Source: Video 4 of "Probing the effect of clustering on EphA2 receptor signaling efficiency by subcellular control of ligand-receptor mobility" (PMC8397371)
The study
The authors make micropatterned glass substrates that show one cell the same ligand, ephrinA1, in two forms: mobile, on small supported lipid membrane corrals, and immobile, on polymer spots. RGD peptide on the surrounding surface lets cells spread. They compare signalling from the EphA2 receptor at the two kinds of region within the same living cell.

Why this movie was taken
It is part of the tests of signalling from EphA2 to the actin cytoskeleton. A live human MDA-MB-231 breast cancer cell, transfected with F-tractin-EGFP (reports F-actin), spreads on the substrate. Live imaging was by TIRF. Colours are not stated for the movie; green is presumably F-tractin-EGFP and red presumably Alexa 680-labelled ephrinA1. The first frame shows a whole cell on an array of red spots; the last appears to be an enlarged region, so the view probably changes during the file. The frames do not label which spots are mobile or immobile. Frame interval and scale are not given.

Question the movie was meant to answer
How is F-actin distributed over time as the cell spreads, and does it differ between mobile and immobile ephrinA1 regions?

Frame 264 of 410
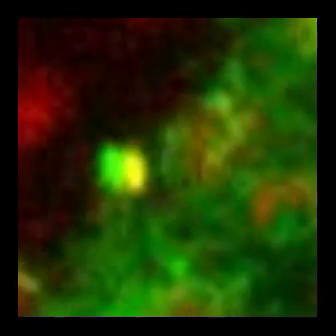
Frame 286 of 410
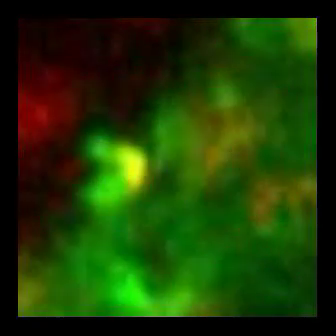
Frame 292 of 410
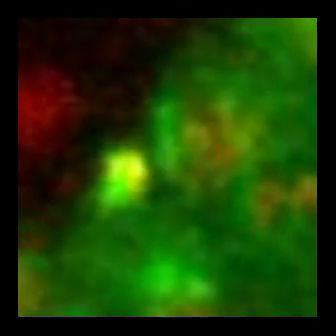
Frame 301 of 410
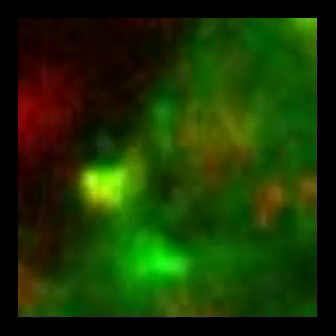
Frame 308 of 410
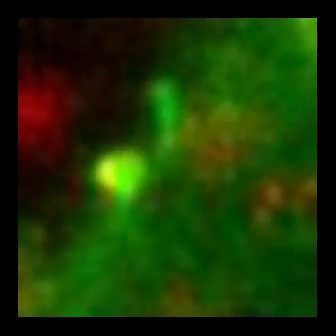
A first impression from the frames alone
Condensed ligand hugs the corral rim while F-actin often occupies the emptied centre. Seen: before condensation the disc is broad. Afterwards the ligand cluster lies near the cell-facing rim (264), the side away from the lower edge (325-335), then the outer rim (339-410). In most of these frames F-actin lies on the corral-centre side of the ligand. Around 335-339 it forms a rounded halo about the size of the original disc. Exceptions are 301-308, when the cluster passes nearer the centre, and 398-410, when actin is on the outer side. Inference: a branched network growing inside a fluid compartment may push the receptor-ligand cluster against the barrier and steer it along the rim. The notes describe separate steps but not this shared geometry. It would mean ligand position is set by confinement plus actin pressure, and that the actin response can spread beyond the ligand. Closer membrane contact over the lipid could also give a disc-shaped TIRF signal.

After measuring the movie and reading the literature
Ligand clusters sit at rims; actin side varies
In one filmed cancer cell, ephrinA1 ligand on small fluid patches mostly gathered in the outer part of the patch (18 of 23 patches), while F-actin lay towards the patch centre in only 12 of 23, so the striking geometry of the enlarged patch is not a general rule.

The claim needs three tests: ligand at the rim across corrals, actin on the centre side across corrals, and actin acting before or against the ligand. The second came out negative and the third gives no support to pushing. Inhibition of Arp2/3 and a membrane marker are also needed and cannot be run here.

The close-up shows one fluid ephrinA1 corral, an enlargement of frames already in the file. Its ligand path is as described: cell-facing rim, near the centre at 298-312, over the top, then the outer rim. In this cell 18 of 23 mobile corrals keep the ligand in the outer half of the area, falling to 10 of 23 if the corrals are 20% larger than measured. The cluster faces the cell body in 22 of 23; the exception is the focal corral. Video 1 shows the same facing in 17 of 17 corrals. The authors state this peripheral trapping and attribute it to confinement and cell forces.

The actin half does not generalise. In the focal corral F-actin lies clearly on the centre side in 72% of frames from 258 to 297 and in none after 346. Across corrals it lies toward the centre in 12 of 23, with the same answer at other distances. Figure 5C already displays the focal offset.

On timing, bright F-actin over the corral centre follows condensation in essentially every corral that reaches threshold (18-19 corrals). That argues against a network in the emptied centre pushing ligand outward at the start. The result does not hold for actin anywhere in the disc: with strict settings only 3 of 23 follow condensation, so actin at the incoming edge may act from the beginning. Ligand steps are not directed away from actin; if anything weakly toward it, at marginal significance. The likely account is cell-ward gathering stopped by the corral edge, as shown for T-cell receptors moved by retrograde flow against barriers. For this cell that is inference.

The disc halo is seen, but discs also fill over 18 of 30 immobile spots against 14 of 23 mobile ones, with 15% and 17% of frames. It therefore does not require a fluid corral. Membrane contact and true assembly cannot be told apart. A podosome-like core, as on fluid RGD membrane, remains possible for one episode.

Limits: one F-actin cell, compressed merged colour, near-saturated green, and mobile identity assigned by whether ligand condensed. Most of what holds is in the source paper.

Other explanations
1) Actin growing inside the corral pushes ligand to the rim and steers it (reader): about 10%. For: geometry at 258-297 and 325-342 in one corral. Against: actin side is even, 12 of 23; centre actin comes after condensation in 18-19 of 18-19 corrals; steps not away from actin. Not excluded for later movement of the focal cluster. Needs Arp2/3 inhibition: cannot be run.
2) The disc halo reflects closer contact or adhesion over any ephrinA1 spot: about 50% for the halo alone. For: immobile spot #28, never condensed (index 1.31 to 1.45), shows an equally sharp disc (204 centre, 48 outside at frame 105); disc-filled episodes in 14 of 23 mobile and 18 of 30 immobile spots, 17% and 15% of frames; mean excess 13.4 and 15.3. Against: real assembly over both surfaces would look the same. Needs a membrane marker: cannot be run.
3) Podosome-like core with ligand displaced, frames 330-342: about 10%. For: resembles PMC7070051. Against: one episode in one corral; discs also form over uncondensed ligand.
4) Fixed channel shift or sequential exposure: about 3%; the offset rotates and changes sign. Green saturation may bias centroids.
5) Actin on the distal, protruding side: fits 250-290 and 398-410, fails at about 326-342 (-71 to -83 in main frames 101-132), and positive in 43% of 23 corrals, p 0.34.

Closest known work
Nearest: PMC8397371 (source, opened): rim trapping by confinement plus cell force is stated and Fig. 5C shows the actin offset. Left as new: only the counts (12 of 23 for actin side; similar discs over immobile spots), which are negative.
PMC2912367 (opened): T-cell receptor clusters carried inward by actin retrograde flow and retained by bilayer barriers. Same: confinement plus actin transport. Differs: T cell, metal lines, frictional coupling.
PMC12936205 (opened): actin waves drive outward movement of T-cell receptor microclusters through WASP. Differs: no corrals.
PMC7070051 (opened): on fluid RGD membrane an F-actin core forms within the cluster, ligand forms a ring and is depleted at the core, with close contact by interference microscopy. Same: F-actin over a ligand-poor centre. Differs: integrin ligand, no corral.
PMC6800454, PMC12993941: search results only, not opened.

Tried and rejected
Fixed channel shift (offset rotates); drift as cause. Centre-side actin as population rule (12/23). Distal side as rule (43%, p 0.34). Push steering. Mobile-specific halo. My first claim that condensation precedes F-actin in 21 of 23 corrals (median lag 11) is threshold-dependent: 11 to 23 of 23 at the ligand and 3 to 23 of 23 for the disc maximum; kept only for actin over the centre. At 5-20 frames after contact actin lay on the rim side of ligand (-14 vs +6.8 control, p 0.011), opposite to the claim but one of several bins; at 90-180 frames it was +14.2, same as control +12.6. Transplant control on immobile spots differs only marginally (p 0.056). Rim bias weakens to 10 of 23 if disc radius is 20% too small. Drift part of the first script crashed and was redone.

